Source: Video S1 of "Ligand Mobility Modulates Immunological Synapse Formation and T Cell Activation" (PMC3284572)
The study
The authors make glass-supported lipid bilayers from two lipids, DMPC and DPPC, mixed in different ratios so that attached ligands diffuse more or less freely. T cells are placed on these bilayers, and the authors test whether ligand mobility affects signalling clusters, actin and T cell activation.

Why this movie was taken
It is the low-mobility condition for ZAP70 in the human Jurkat T cell line, to be compared with a fluid bilayer. Wild-type Jurkat cells were transiently transfected with ZAP70-GFP, a GFP-tagged tyrosine kinase that is recruited to signalling microclusters after T cell receptor engagement. The bilayer carries the stimulating anti-CD3 antibody OKT3, linked through biotin and neutravidin. Live TIRF imaging at 37°C, 60× objective, shows GFP near the contact with the bilayer; brighter means more ZAP70-GFP there. Single greyscale panel, no printed clock or scale bar. The caption gives a length of 90 s; the file has 90 frames, so probably about 1 s per frame, although the methods state 0.1 s acquisition intervals.

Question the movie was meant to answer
How do ZAP70-GFP microclusters behave over time, and do they change position, when the stimulating ligand has low mobility?

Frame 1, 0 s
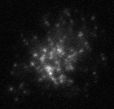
A Jurkat T cell is pressed against a lipid bilayer carrying OKT3, an antibody that grips the CD3 subunits of its T cell receptors. In T cells generally, receptor binding lets Lck phosphorylate the CD3 and zeta tails, and cytosolic ZAP70 docks on these through its paired SH2 domains, becomes active and phosphorylates LAT and SLP-76. Receptors and kinase gather in microclusters, which on fluid bilayers are usually carried inward by actin flow. Here the ligand diffuses poorly, so a bound receptor should be tethered against that pull; the test is whether ZAP70 clusters stay put, and whether they persist or fade.

The cell has already engaged the ligand, since ZAP70-GFP is concentrated in many separate puncta at the contact rather than spread evenly. The strongest recruitment lies in an irregular central group of spots and elongated patches, some probably several unresolved clusters, while fainter, isolated puncta mark outlying parts of the contact. No single compact central cluster has formed. The haze around the central patches is probably unbound cytosolic ZAP70-GFP where the membrane lies close to the glass, so closer contact could account for some of the central brightness. One frame cannot show whether any cluster is moving.

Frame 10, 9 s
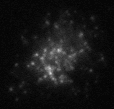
The low-mobility ligand is holding most receptor-ZAP70 assemblies nearly in place, but not rigidly. The brightest central cluster and most neighbouring puncta keep their positions over 9 s, as do the outlying spots on one far side of the contact. A few peripheral clusters creep inward: one isolated punctum moves steadily toward the centre until about 6 s and then nearly stops, while several on the opposite flank make smaller inward shifts. Opposed directions argue against drift of the whole cell. Centripetal actin flow is probably pulling on all of them, with the slow bilayer resisting to different degrees, though actin is not labelled here.

ZAP70 content changes more than position. An elongated central patch narrows to a spot with a thin trail, a broad patch nearby dims, and a small punctum beside the brightest cluster gains signal. ZAP70 exchange with the cytosol could explain this, as could receptor regrouping or small changes in membrane height; bleaching may add to the dimming, but not to the gains.

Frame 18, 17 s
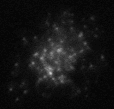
The low-mobility ligand still anchors most receptor-ZAP70 assemblies: the brightest central cluster, most of its neighbours and the lower outlying puncta hold position for another 8 s. The exceptions are peripheral clusters, and they do not all move alike. One at the upper margin and a fainter one on the upper flank creep inward, fitting weak centripetal drag. On the near flank a small punctum that has been edging inward closes on a bright, stationary cluster and by 17 s is only a shoulder on its outer side, so some assemblies can be brought together over short distances. An isolated cluster on the opposite flank stays still until about 13 s, then moves steadily, but mostly around the contact rather than into it. That weakens purely centripetal flow as the only cause; local actin forces or membrane movement probably contribute.

ZAP70 content continues to change in place. The broad patch beside the brightest cluster loses definition, while several outlying puncta become clearer. Such opposite changes without much travel suggest local ZAP70 exchange or changes in receptor phosphorylation, although shifts in membrane height remain possible. No central convergence is visible.

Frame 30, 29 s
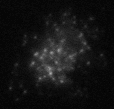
The low-mobility ligand keeps the receptor-ZAP70 assemblies anchored, and what movement there is comes in short episodes. Two isolated clusters on one flank shift together until about 21 s, the nearer one obliquely inward and the outer one mostly around the contact. Both then nearly stop, although each creeps a little late in the interval. This shared slowing suggests a local pull, perhaps actin that grips and then slips past tethered receptors; in Jurkat cells on patterned bilayers, actin slows over trapped receptor clusters and then regains speed, as expected of a frictional link (PMC2912367). The upper-margin cluster edges inward as it dims, while the central clusters hold their positions.

Receptor-ZAP70 assemblies are also joined and divided locally. On the near flank, the small approaching punctum and its bright, fixed neighbour form one elongated cluster by about 26 s. On the upper part of the same side, an isolated cluster weakens into a streak from about 20 s and is two spots along the margin by about 27 s, so it probably split rather than simply lost ZAP70. The broad patch beside the brightest cluster and the arc leading into it thin; ZAP70 release, sharper focus or reduced cytosolic haze could contribute, and bleaching may add to the overall dimming.

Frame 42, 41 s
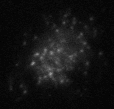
The slow ligand continues to fix where the receptor-ZAP70 assemblies sit, while the amount of ZAP70 in each keeps changing. The brightest central cluster and its main neighbours hold position for another 12 s. The two isolated clusters that nearly stopped earlier creep only slightly, the nearer one inward and the outer one obliquely around the contact, so any remaining pull, probably from actin, produces little transport.

ZAP70 signal falls in the broad patch beside the brightest cluster, and one outlying cluster at the lower edge, stationary until now, fades into the background by about 40 s. In contrast, the near-margin cluster that had taken up its small neighbour rounds up and brightens from about 38 s, and a faint punctum becomes clear on the opposite flank by about 35 s. Bleaching cannot explain these gains. Compaction of the two joined assemblies, ZAP70 recruitment or closer membrane contact could explain the first, and recruitment or contact the second.

The split outlying cluster persists as two spots that draw apart along the margin, widening their gap by about half while the lower one brightens. Local tension along the edge could separate them, but neither actin nor the membrane is visible here.

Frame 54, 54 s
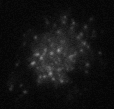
The slow ligand still prevents the receptor-ZAP70 assemblies from converging, but local forces on them differ. The main central clusters hold their places, while the upper-margin cluster continues to creep inward, now without clear loss of ZAP70. A cluster farther out at the same margin also edges inward, toward a stationary neighbour, as expected from centripetal pull. On one flank, however, two outer clusters shift toward each other along the margin, the one nearer the upper margin mostly by about 48 s. Their opposite directions rule out whole-cell drift as the cause and suggest local actin contraction or membrane movement.

ZAP70 signal also condenses in places. The trail below the brightest central cluster becomes a distinct punctum by about 52 s, and two neighbouring puncta become clearer. On the opposite flank, one stationary cluster brightens late while another fades. A small central punctum weakens from about 46 s without leaving its place, so its receptors may stay tethered while less ZAP70 is bound. Local receptor regrouping and ZAP70 exchange probably contribute, although changes in membrane contact remain possible.

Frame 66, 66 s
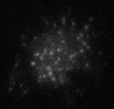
The slow ligand still holds the receptor-ZAP70 assemblies as separate clusters. The main central puncta stay in place for another 12 s, while the outer member of a pair at the upper margin creeps inward until it nearly touches its stationary neighbour, the two appearing as one streak at 66 s. This fits weak centripetal pull, probably from actin, on incompletely immobilised receptors, but it brings about only a local approach rather than transport to the centre. On one flank, the lower of the two clusters that had been approaching each other slides past along the edge of the contact and is nearly gone by about 60 s, without its neighbour gaining signal; loss of ZAP70 or of membrane contact explains this better than fusion.

ZAP70 gathers at some fixed sites as it is lost from others. A diffuse upper-central patch condenses into a punctum by about 60 s and persists, and a stationary cluster on the opposite flank brightens, while a compact cluster at the lower edge weakens and spreads. Local recruitment and release, receptor regrouping or changing membrane contact could explain these opposite trends; bleaching alone could not. A faint punctum beside a central one stands out briefly at 64–66 s.

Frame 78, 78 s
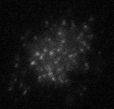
The slow ligand still keeps the main receptor-ZAP70 assemblies in place, but grips its outliers unevenly. One faint cluster on the outer lower flank moves obliquely inward at a fairly steady pace, while two nearby clusters stay put. Such selective movement suggests that actin pulls locally on a few weakly tethered assemblies rather than sweeping the contact as a whole. The elongated patch on the opposite side of the contact does not travel: both of its ends stay fixed while the outer one dims, so ZAP70 content shifts without transport.

The upper-margin pair stays resolvable as two spots until about 70 s; the outer one then disappears, leaving mainly the inner one by 76 s. The inner spot brightens as the outer is lost, which fits fusion, although loss of ZAP70 from one cluster and recruitment to its neighbour would look the same.

Elsewhere ZAP70 changes in place. The upper punctum inside that pair brightens at about 72–75 s, then partly falls back, while the arc leading into the brightest lower cluster fades. The faint punctum beside a central one almost disappears at about 73 s and then returns weakly, consistent with ZAP70 exchange or fluctuating membrane contact.

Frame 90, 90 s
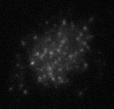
The slow ligand still holds the main receptor-ZAP70 assemblies in place, so the movie ends with many separate clusters and no central convergence. The margin remains the more mobile zone. On the upper flank, the outer of the two spots that formed when one cluster split moves along the edge toward the other, mostly by 82–84 s, and the two form a single elongated cluster again by about 86 s. Near the opposite upper margin another cluster creeps slowly and obliquely inward. Both fit weak, local pulling, probably by actin, on incompletely tethered receptors.

ZAP70 also condenses where it stands: a broad lower-central patch resolves into two puncta by about 80–83 s, and an outlying cluster at the lower edge brightens. Meanwhile, a central punctum dims into a streak from about 86 s, and an outlying cluster on the near flank loses much of its signal by about 84 s. Exchange with the cytosol, receptor regrouping or changing membrane contact could explain these opposite trends.

Over 90 s, ZAP70 clusters persisted with little net transport. The companion fluid-bilayer cell behaves differently, its clusters travelling inward into a compact mass, which supports ligand mobility as the cause, though from one cell per condition.

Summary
OKT3 on the bilayer engages the T cell receptor complex. In T cells, Lck then phosphorylates the receptor tails and ZAP70 docks on them, so each punctum probably marks a receptor-ZAP70 assembly. At 0 s the Jurkat cell already has many, concentrated in irregular central patches. Most assemblies hold position for 90 s, including the brightest central cluster and several outlying ones, as expected if slow ligand anchors receptors against actin flow. A minority, mainly at the margin, move, and their net radial shifts are inward: an upper cluster creeps inward through most of the movie, and two isolated clusters on one flank shift between about 13 and 21 s, then slow sharply. Some clusters join a neighbour, on the near flank by about 26 s and on the upper flank at 84–87 s. Meanwhile ZAP70 content changes in place. Broad patches thin or condense into puncta, for example by 52, 60 and 80–83 s, while other sites fade or brighten. The cell ends with scattered clusters and no central accumulation.

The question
With low-mobility ligand, most ZAP70-GFP microclusters persist and stay nearly fixed, while their brightness and shape fluctuate. Of 54 clusters followed for at least 30 frames, the median net shift is only about 1% of the contact width; 11 end clearly nearer the centre and none clearly farther out. Comparing 0, 17, 41, 66 and 90 s shows both the fixed sites and the inward creep of the upper cluster. In the companion fluid-bilayer movie, most tracked clusters move inward, with a median shift about six times larger in image units, and the contact ends as one compact mass. The contrast supports ligand mobility as the control on transport, but it rests on one cell per condition, the fluid contact also contracts, and the ligand is not visible. Uncertain frame timing and the missing scale bar prevent reliable speeds. Bleaching and membrane height limit how far brightness reports ZAP70 binding.

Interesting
First, one outlying cluster on the upper flank splits into two spots at about 20–27 s; these draw apart along the margin until about 42 s, then approach and rejoin at 84–87 s. Slow ligand may therefore tether an assembly loosely enough for local edge forces to divide and reunite it. Confidence is moderate for the sequence, low for the cause; membrane movement is equally possible. Labelled OKT3, a membrane dye and labelled actin would separate these.

Second, two neighbouring clusters on one flank move and slow together, while most clusters stay still. They may share an actin structure that grips and slips; a frictional link between actin and receptor clusters is supported in Jurkat cells on patterned bilayers (PMC2912367). The shared timing is fairly clear, the mechanism here is a guess. Imaging actin alongside ZAP70, with acute actin or myosin inhibition, would test it.

Third, the brightest central cluster falls to about half its signal while a fixed cluster at the near flank, which took up a small neighbour early on, stays level and is the brightest by 90 s. Uniform bleaching cannot give both, so ZAP70 binding may be regulated site by site, although fusion, membrane height and changing haze also contribute. Confidence is moderate for the change, low for the cause. Imaging ZAP70 with a phosphorylation reporter and a membrane reference would help.

